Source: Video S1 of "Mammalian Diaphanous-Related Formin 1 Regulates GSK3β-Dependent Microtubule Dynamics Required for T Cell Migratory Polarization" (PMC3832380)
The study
The authors compare T cells from normal mice and from mice lacking mDia1, a Rho-regulated protein that acts on the cytoskeleton. They examine cell shape, adhesion, movement and microtubules after the integrin LFA-1 on the T cell binds its ligand ICAM-1.

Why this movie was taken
It is the wild-type control; a companion movie shows mDia1-deficient cells. Splenic T cells were activated with anti-CD3 and anti-CD28 for 2 days, then grown in IL-2 for 6 days. They were placed on a dish coated with ICAM-1-Fc (3 µg/ml) at 37°C in buffer with 5 mM Mg2+ and 1 mM EGTA. Single panel, differential interference contrast (DIC), no fluorescent marker: the grey relief shows cell outlines and surface texture only. Images are about 15 s apart according to the methods; 1 s of video is 2.5 min of real time. No clock or scale bar is visible. Fine horizontal lines on some cells look like a video artefact.

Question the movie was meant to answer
What shapes do normal T cells take on ICAM-1, and do they move, how far and how steadily in one direction?

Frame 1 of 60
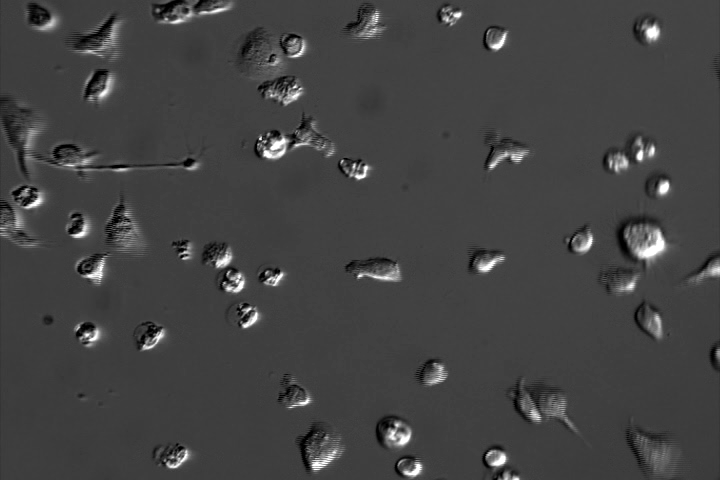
These are mouse T-cell blasts, activated and expanded in IL-2, sitting on ICAM-1, the ligand of their integrin LFA-1. Mg2+ with EGTA, which removes Ca2+, favours LFA-1's ligand-binding state, so adhesion needs no chemokine or antigen. In migrating T cells generally, bound LFA-1 couples to actin: polymerisation pushes a flat front forward, while Rho-driven myosin contraction pulls in the rear, or uropod, and adhesions must release there. mDia1, a Rho effector that nucleates actin filaments and influences microtubules, is present here, so the movie sets the normal standard for shape and movement.

The population is already mixed. Many cells have spread and polarised into triangular, fan-like or elongated forms, some with a broad thin margin opposite a narrow tail, as expected if LFA-1 is engaged and front and rear have separated. Others remain round and refractile, so they are probably weakly attached; the coarsely granular or blistered ones may be dying. One very long, thin process ends in a small knob with fine filaments, perhaps a tail still anchored after its cell body moved on, though DIC cannot establish its origin. A single frame shows polarity but not movement; tracking must reveal whether broad edges lead and tails release.

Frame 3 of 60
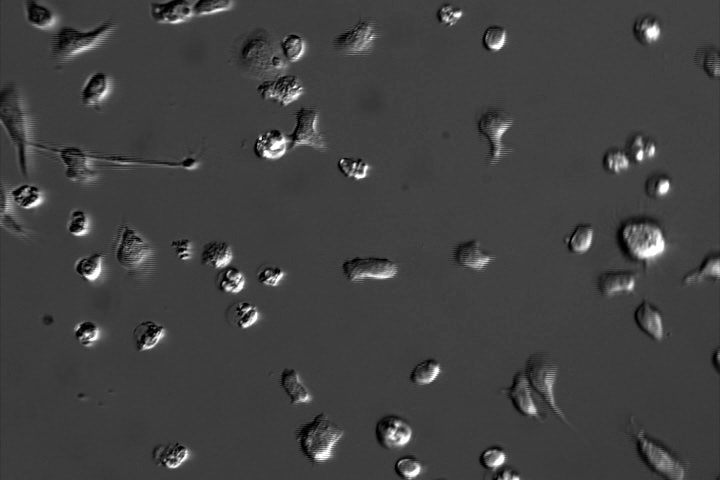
The polarised T cells are now shown to be crawling, with the broad margin leading and the narrow end trailing. In the overlapping pair, the tailed cell carries its wide front past its neighbour while its tail tip follows, and the triangular blast near the long process advances its broad base as its pointed end shortens. This fits actin-driven protrusion coupled to LFA-1 at the front and, probably, Rho–myosin contraction with adhesion release behind.

Polarity is also being reset. One irregular cell enlarges one lobe, draws its other arms together and becomes a rounded front with a single tail, as if one protrusion had won. The large fan-shaped cell narrows into an elongated form.

The long process straightens as a small cell shifts across it, while its knob stays put. It therefore behaves like a taut tether, apparently joined to the spread cell at its other end. The round, granular cells hardly move, so attachment alone has not mobilised everyone.

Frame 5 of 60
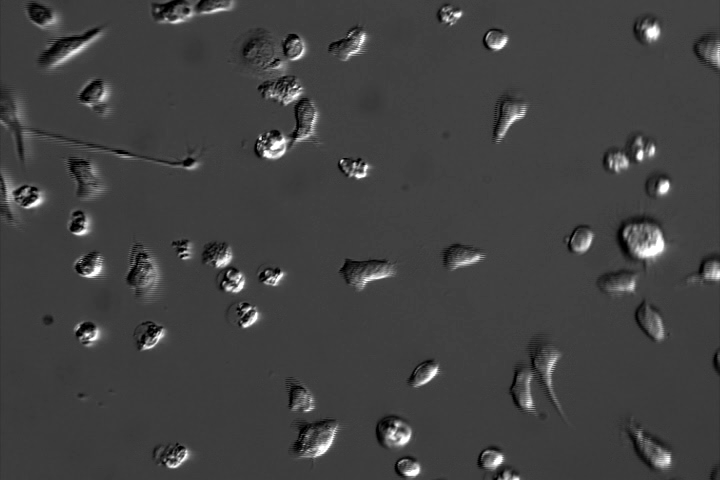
The motile blasts are keeping a direction over successive steps, with rear release now clearly setting how each advances. The cell that had resolved to one front moves as a unit: its tail tip slides up behind the body while its front broadens to one side, suggesting a gradual turn rather than a new polarity. The tailed cell of the pair does the opposite, pushing its front on while its tip barely shifts. Its rear LFA-1 adhesions are probably still holding, so front and rear are not always synchronised. The triangular blast keeps its heading, and a compact cell in mid-field becomes a wedge, broad end leading.

The blast beside a bright granular cell gathers its spread edges into a curved body that extends away, its thin rear still touching that neighbour.

The small crossing cell has crawled clear of the long process, which pivots about its fixed knob as the spread cell shifts, strengthening the tether reading. Round, granular cells stay put, so these displacements are not stage drift.

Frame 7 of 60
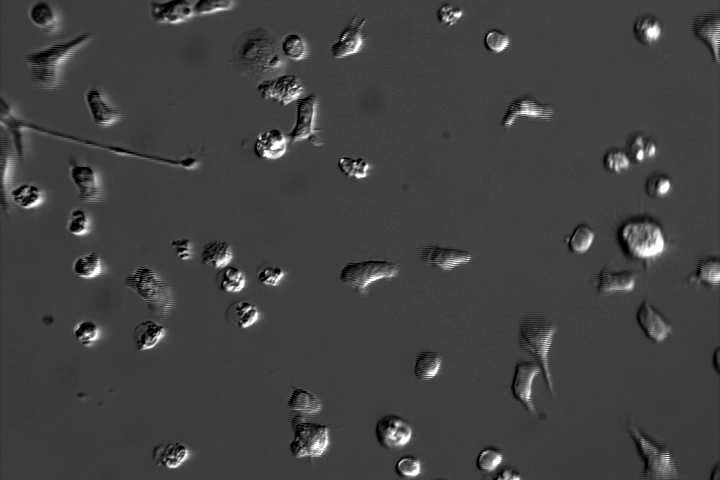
Rear release now catches up in the tailed cell of the pair. Its tip, nearly fixed before, slides forward about as far as its broad front advances, so the earlier lag was temporary. LFA-1 bonds probably held until rear contraction overcame them, though DIC shows neither bonds nor force.

The single-front cell completes the turn suggested earlier. Its margin extends sideways, its body bends, and its tail follows from the old direction, so it steers with its front without first losing polarity. The mid-field wedge instead keeps its heading, pushing out a thin sheet with its rear close behind.

Other blasts are still switching shape. A spindle above the long process spreads one end into a fan, its other end remaining as a tapering tail, whereas a small spindle in the lower field rounds up, perhaps because contraction or lost adhesion outweighs protrusion. Persistence therefore varies among these wild-type cells, and the round, granular ones remain in place.

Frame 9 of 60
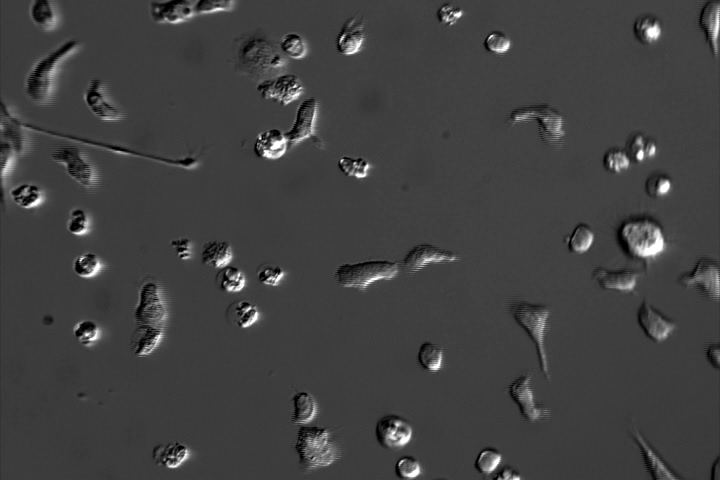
The crawling blasts are settling into a single front-rear axis, and each steers by shifting protrusion within an existing front. The spindle that had fanned out above the long process loses its side corner and becomes a comma, with a broad leading end and a tapering tail. One front and one contractile rear have probably outcompeted the third protrusion. In the bent blast farther across the field, the front turns almost at right angles while the rear still follows the old path.

Rear release stays in step in the tailed cell of the pair, whose tip again follows its front. Its partner parts from it, and its formerly narrow far end spreads into a foot, possibly a new front. In contrast, a blast leaving the lower field edge draws out a long tail behind an almost fixed tip, consistent with lingering LFA-1 adhesion.

Contacts do not at once halt movement. The mid-field wedge curves its front beside its elongated neighbour, and the triangular blast followed from the start, now elongated, runs into a granular cell and partly overlaps it. A spread blast near the upper edge instead rounds up, trailing fine straight spikes, probably retraction fibres.

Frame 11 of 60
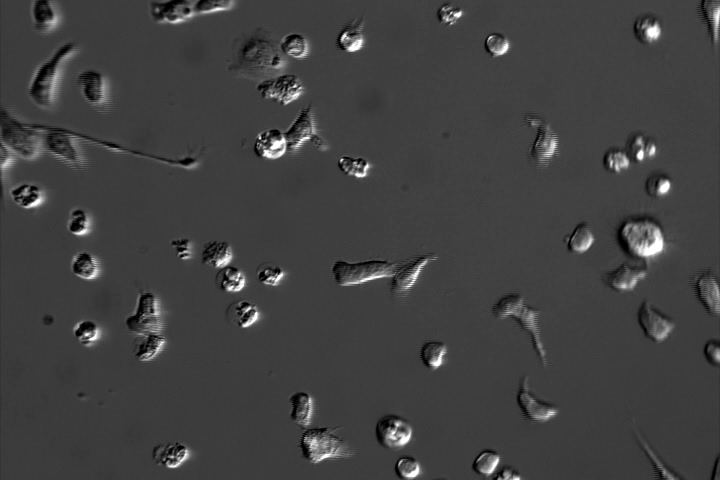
The crawling blasts are now turning by putting out a new lobe from one side of the front and then drawing the rear in along the same bend. The tailed cell of the former pair shows the start of this: one corner of its fan swells into a rounded lobe and the other corner narrows, while the tail tip moves up only slightly. Actin protrusion has probably been concentrated at one corner. The bent blast farther across the field shows the end, its old rear arm shortening as the body moves off on the new heading. The mid-field wedge also swings its front aside, sliding past its neighbour's end with its tail shortening.

The tailed cell's ex-partner supports the earlier guess that its foot was a new front: the foot broadens and the opposite end thins into a tail.

Rear release is still uneven. The blast leaving the lower edge keeps its tail tip almost fixed as its body passes out of view, probably held by persistent LFA-1 adhesion.

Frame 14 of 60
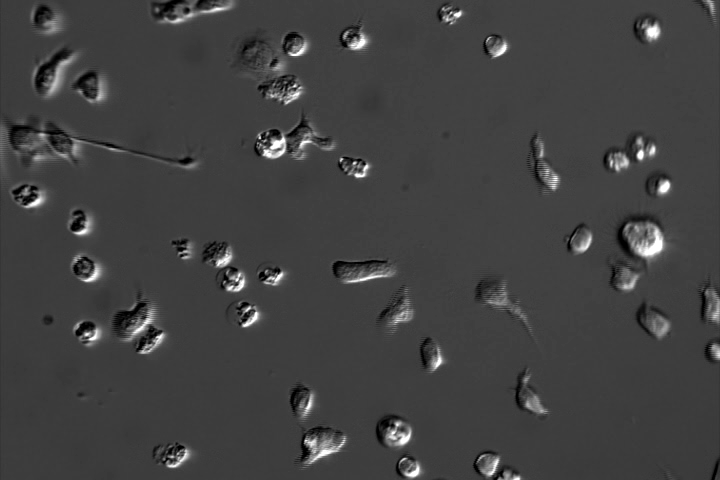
The tailed blast from the former pair has completed the turn it began: its side lobe becomes the leading front, the competing corner is absorbed, and the body follows onto the new heading. Its tail thins and its tip advances less than the front, so rear release again lags behind protrusion. The mid-field wedge is better coordinated. It crawls clear of its nearly stationary elongated neighbour, its tail tip keeping pace, then widens its front again. The bent blast also draws in its hooked rear and straightens into a spindle.

Beyond the lower edge, the stretched tail finally slides out of view, so its anchorage was temporary; contraction probably overcame the remaining LFA-1 bonds.

Not every protrusion wins. The ex-partner's broad foot narrows to a point with little net advance, so it has not been sustained as a front as I suggested. The blast against the bright granular cell extends a blunt arm and a second lobe but stays put, perhaps because its protrusions compete.

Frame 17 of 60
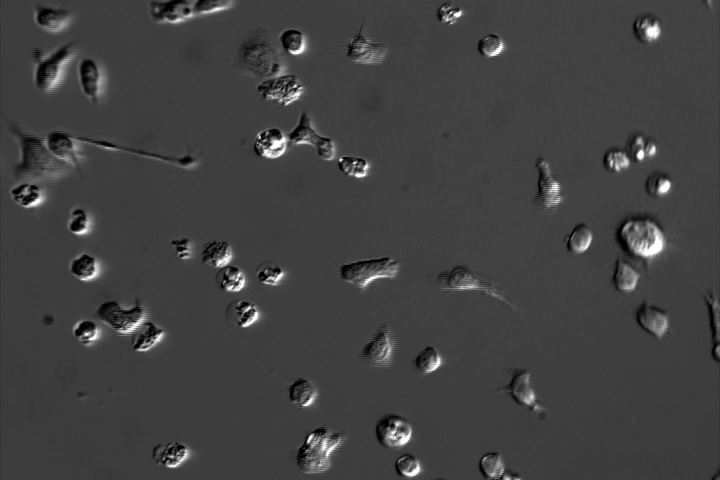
Rounded blasts can spread again, so roundness on ICAM-1 is not always a fixed or dying state. The blast near the upper edge that had rounded up a few frames earlier, with one thin spike left, flattens into a fan away from that spike, which now lies behind like a tail. It shifts by less than a cell width, so this is re-spreading rather than established crawling. The switch takes only a few frames, too fast to need new gene expression. More likely, existing LFA-1 and actin engaged on one side while the spike marked the rear. The blistered granular cells still do not respond.

The wedge's elongated neighbour, until now nearly immobile, draws in one end and pushes a pointed lobe from its flank, perhaps a new front. The triangular blast that met a granular cell bends into a crescent, its new front turned aside while a spike marks its old rear.

The tailed blast pushes a thin sheet onward, and its tail tip now advances about as far, so its rear lag was again temporary. The wedge keeps its heading with little lag. The ex-partner broadens and sprouts side processes but goes nowhere, consistent with competing protrusions. A blast in the lower field withdraws its tail from its neighbour and rounds up, so polarity is also reversible.

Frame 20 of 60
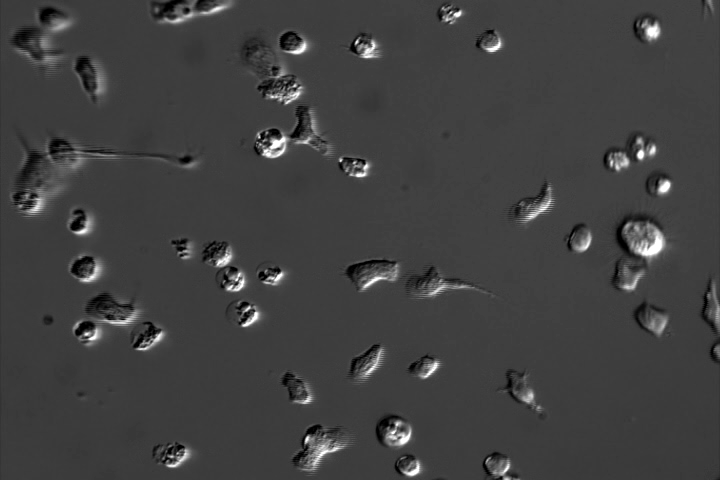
The bent blast gives a clear view of a crawling cycle with a turn. It shortens into a compact, domed body as its rear is drawn in, then pushes a lobe out to one side and leaves as a curved spindle on a new heading, all within a few frames. Contraction probably pulls the body together before actin rebuilds a front elsewhere.

The tailed blast instead keeps its heading. Its body fills the earlier thin sheet, the front flares, then one corner folds back as a fresh sheet extends ahead. Its tail tip follows only part of the way.

Re-spreading can be brief: the fan loses its long spike and rounds up almost in place. Conversely, the lower-field blast that had rounded up elongates again, as does a rounded blast near the wedge. Such rapid switching suggests adhesion and actin are remodelled locally. The crescent-shaped blast leaves the granular cell it met and crawls toward another, so that first contact only diverted it. The ex-partner and the blistered granular cells still gain little ground.

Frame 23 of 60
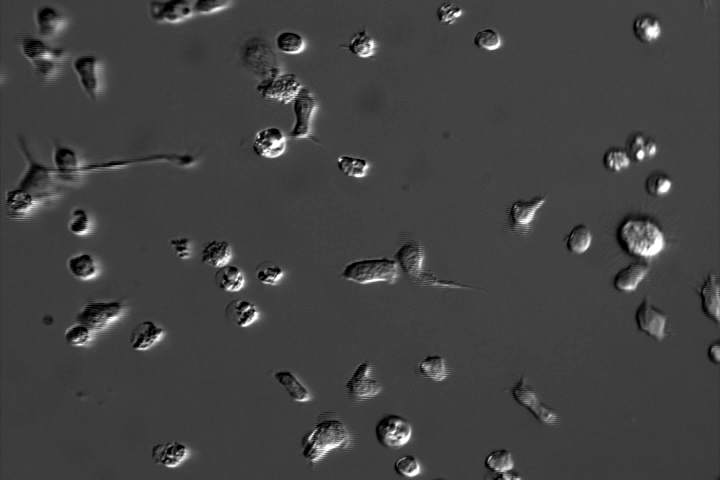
The tailed blast makes its sharpest turn yet by redirecting its front without building a new rear. As its sheet reaches the end of its elongated neighbour, protrusion shifts to one side, the old leading lobe is drawn in and the body flows after the new front, almost at right angles to the tail. The tail tip gains little after the first step, so adhesion still lags behind. The neighbour hardly yields and may act as a physical barrier, but a spontaneous turn is also possible.

Competing protrusions are now resolving elsewhere. The ex-partner, long stalled, pulls in its side processes and becomes a tapered cell advancing a blunt foot, as expected if one front has won. The blast beside the bright granular cell withdraws its side lobe and extends instead toward another granular cell, leaving a thin trailing point. Meanwhile the bent blast shortens and swings its front again, its narrow rear sliding forward. Wild-type cells thus keep one axis while changing course often.

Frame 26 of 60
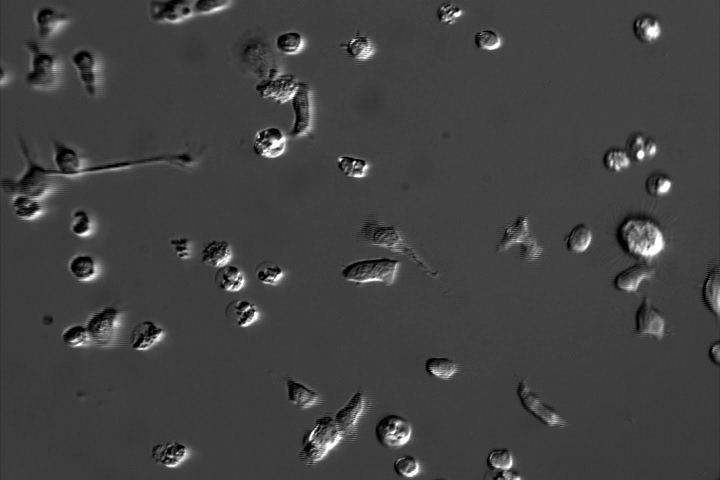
The tailed blast's rear now catches up with the sharp turn its front made. The blast rounds the end of its immobile elongated neighbour and passes along its flank. Its tail swings from a bend into line with the new heading, and the tip slides forward at least as far as the body advances. Rear LFA-1 bonds probably yielded once contraction pulled along the new axis, so the earlier lag delayed this turn's completion without stopping it.

The bent blast shows the opposite: polarity splitting. It absorbs its narrow rear, flattens into a wedge, then pushes out divergent arms around a thinned middle with little net progress. Several sites of actin protrusion probably compete, with no single rear established.

The mid-field wedge has meanwhile crawled on into the lower field, still broad end first, and now elongates into contact with a larger granular cell. In contrast, the blast that began as a triangle presses against its second granular cell and swings its front from one side to the other without leaving, so a contact can also end a run. Beside the bright granular cell, another blast straightens and draws in most of its thin trailing point.

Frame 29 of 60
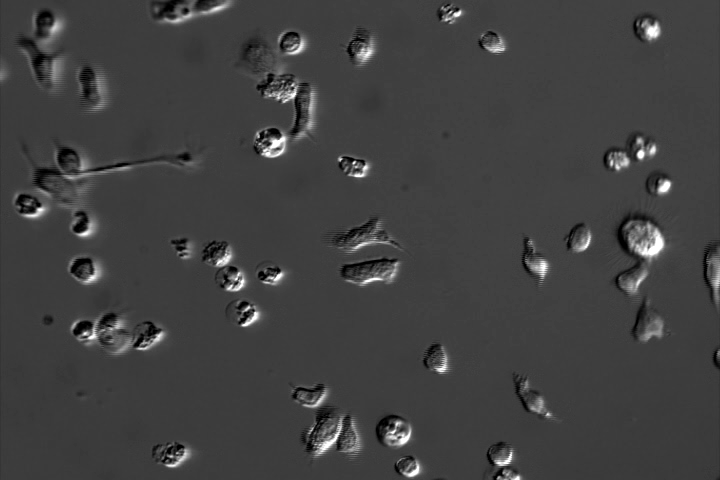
The competing protrusions are now resolving into single fronts. The bent blast, which had split into divergent arms, passes through a ragged, constricted stage, then gathers into one compact body with a thin tail on the opposite side and shifts toward its broader end. Contraction probably absorbed the losing arm once one actin-rich side dominated. The tailed blast does the same while crawling: its front briefly has two corners, then the one running along its neighbour's flank extends and the other shrinks. Its tail tip slides forward about as far as the front, so rear release keeps pace.

In the lower field, the wedge slides along the granular cell it met, narrow end trailing, so contact does not stop it. The ex-partner, now a spindle, has not kept its blunt foot as a front: the foot thins to a point, while its fixed opposite end frays into fine prongs. These are probably retraction fibres held by residual LFA-1 adhesions, though they could be small new protrusions.

The spiky blast near the upper edge, rounded since its last spread, draws in its side spikes and elongates once more. The spread cell shifts its body under the long process, whose knob remains anchored.

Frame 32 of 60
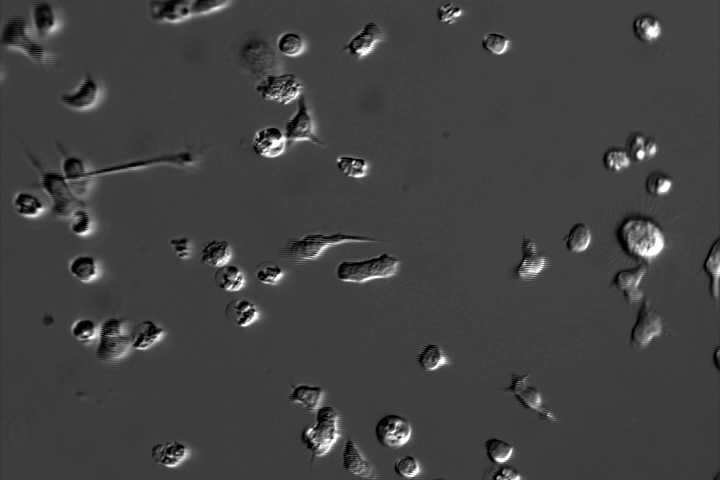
The tailed blast turns its resolved polarity into a fast, straight run. It absorbs the second corner, streamlines and clears its neighbour's far end, with its front gaining more ground than its tail tip. The thinning tail does slide forward, so rear LFA-1 adhesions probably yield, but more slowly than actin extends the front.

In the lower field, the wedge-shaped blast crawls free of the larger granular cell, narrow end trailing. The contact was therefore transient, and this cell kept its polarity through it.

The bent blast instead sweeps its flattened front from one side to the other while its narrow rear barely moves, so a held rear with a wandering protrusion gives little progress. Beside the bright granular cell, another blast shortens into a triangle with several pointed corners, probably contracting against separate attachments. Near the upper corner by the long process, a Y-shaped blast draws in its lower body and broadens one arm into a front. Persistence thus seems to require both a single front and a yielding rear.

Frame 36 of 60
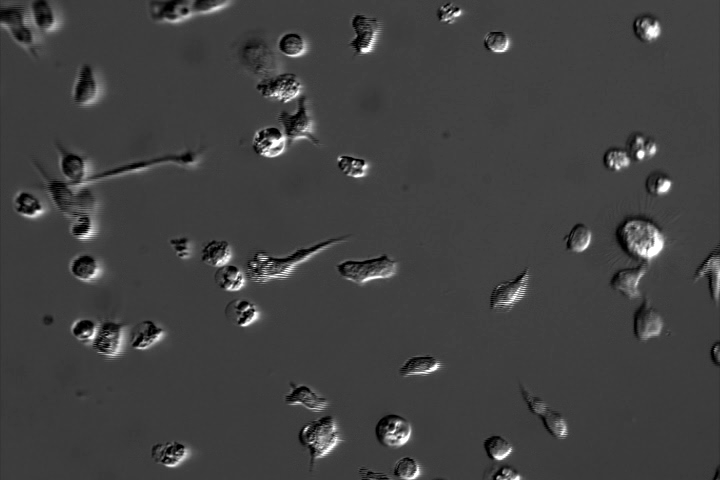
The bent blast now confirms that progress needs both a single front and a yielding rear. Its wandering front settles on one side, and the rear that had barely moved slides after it, so the cell crawls off as a tapered spindle. Contraction probably overcame the LFA-1 bonds holding its rear.

The tailed blast continues its run until it meets the granular cells. Its tail tip catches up with the front early on, then both nearly stall. A small granular cell at its front shifts with it, apparently pushed or carried, so that cell is probably only weakly attached.

In the lower field, the ex-partner gathers its prongs into one thin tail, its tip still where it has been since the start, while its opposite end rounds and advances. That favours reading the prongs as retraction fibres at a rear. Nearby, a compact, rounded blast elongates and begins to shift, another quick recruitment. The wedge keeps its heading almost out of view, having covered about eight cell widths from its start in mid-field. The blast beside the bright granular cell still changes shape without leaving.

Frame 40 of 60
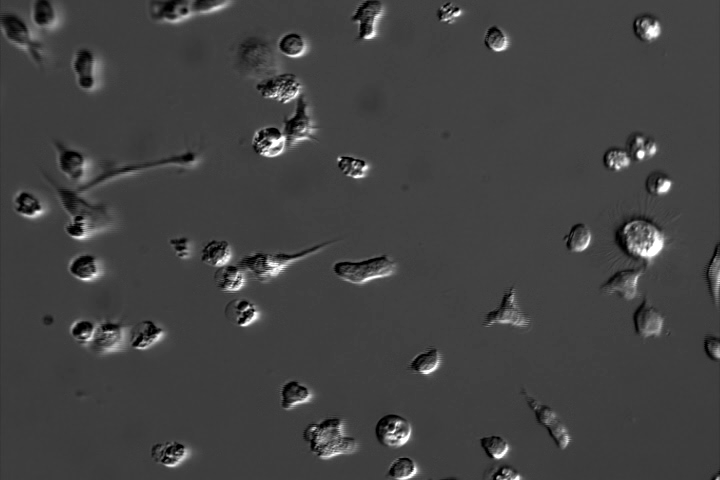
The bent blast is slipping from directed crawling back toward competition within its front. It first keeps its heading, with its tail sliding in behind, but then its leading margin spreads sideways into two corners, leaving a triangle. The rear yields this time, so the split front is probably what now limits progress. In the lower field, two smaller elongated blasts shorten into compact bodies, suggesting that contraction or weakened adhesion has outweighed protrusion.

The larger granular cell there withdraws its tail, rounds up and then puts out broad lobes from its side. It has thrown out and withdrawn lobes throughout the film without travelling, unlike the smooth-edged, blistered cells that keep their shape. A coarse surface therefore does not rule out active actin remodelling.

The tailed blast remains stalled against the granular cells, its front narrowing toward the gap between them while its tail creeps up. Meanwhile the spread cell extends a broad sheet, and the long process bends near it while its knob stays fixed. The process remains anchored but is not always a straight, taut tether.

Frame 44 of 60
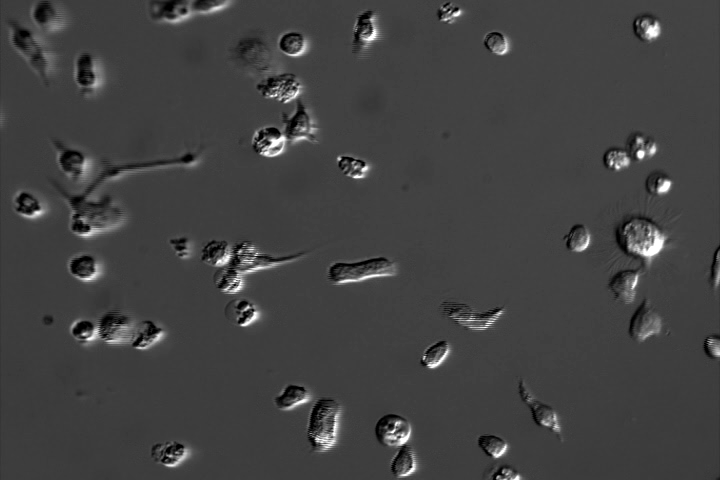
The bent blast resolves the split front: its two corners first spread apart, then one extends into a thin sheet while the other is withdrawn. The old apex becomes the tail, and the cell leaves as a curved spindle on a new heading. Actin assembly has probably concentrated at the winning corner, so a split front can be a turning step as well as a stall.

The larger granular cell absorbs its lobes, rounds up and elongates into a column, though without a clear front or sustained travel. The tailed blast gains little ground against the granular cells; its body bunches up while its tail tip slides in, so contraction and rear release continue after forward progress is blocked. In the lower field, the thin-tailed spindle instead bulges centrally and its broad front tapers, suggesting weakened protrusion.

The long process sharpens its bend into a kink at a small node as the spread cell's sheet reshapes nearby. Its outer segment is straight, so the node may be a second anchorage under tension.

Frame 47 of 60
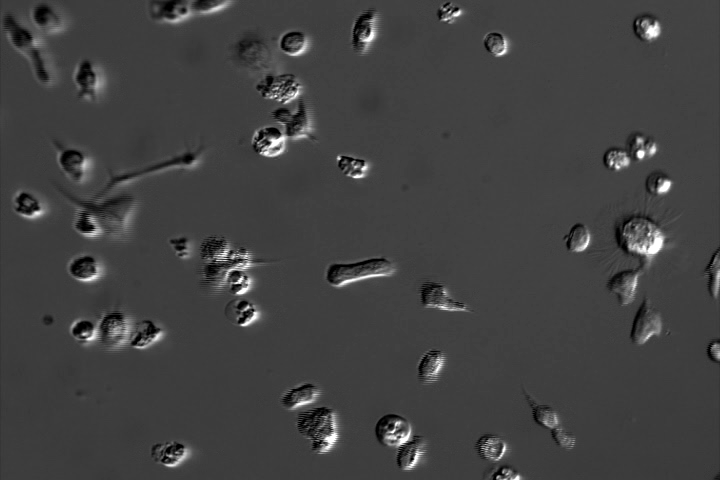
The tailed blast ends its stall by squeezing through the granular cells. Its body passes into the gap and bulges out on the far side, one granular cell is displaced, and the tail shortens behind. Actin-driven protrusion probably opened a path while rear contraction drew the body through, so these loosely attached neighbours delayed it without changing its heading.

The bent blast carries its turn into a run, its thin sheet filling into a broad front and its tail sliding after it. The lower-field spindle, whose protrusion seemed to be weakening, instead swells its tapered front into a rounded lobe beyond a narrow neck, while its tail thins. The larger granular cell spreads a broad lobe from one flank, still with little travel.

As the spread cell widens its sheet, the process's node shifts toward it and the outer segment swings about the fixed knob. The node is therefore not the firm second anchorage I suggested; it may be a movable junction or branch point.

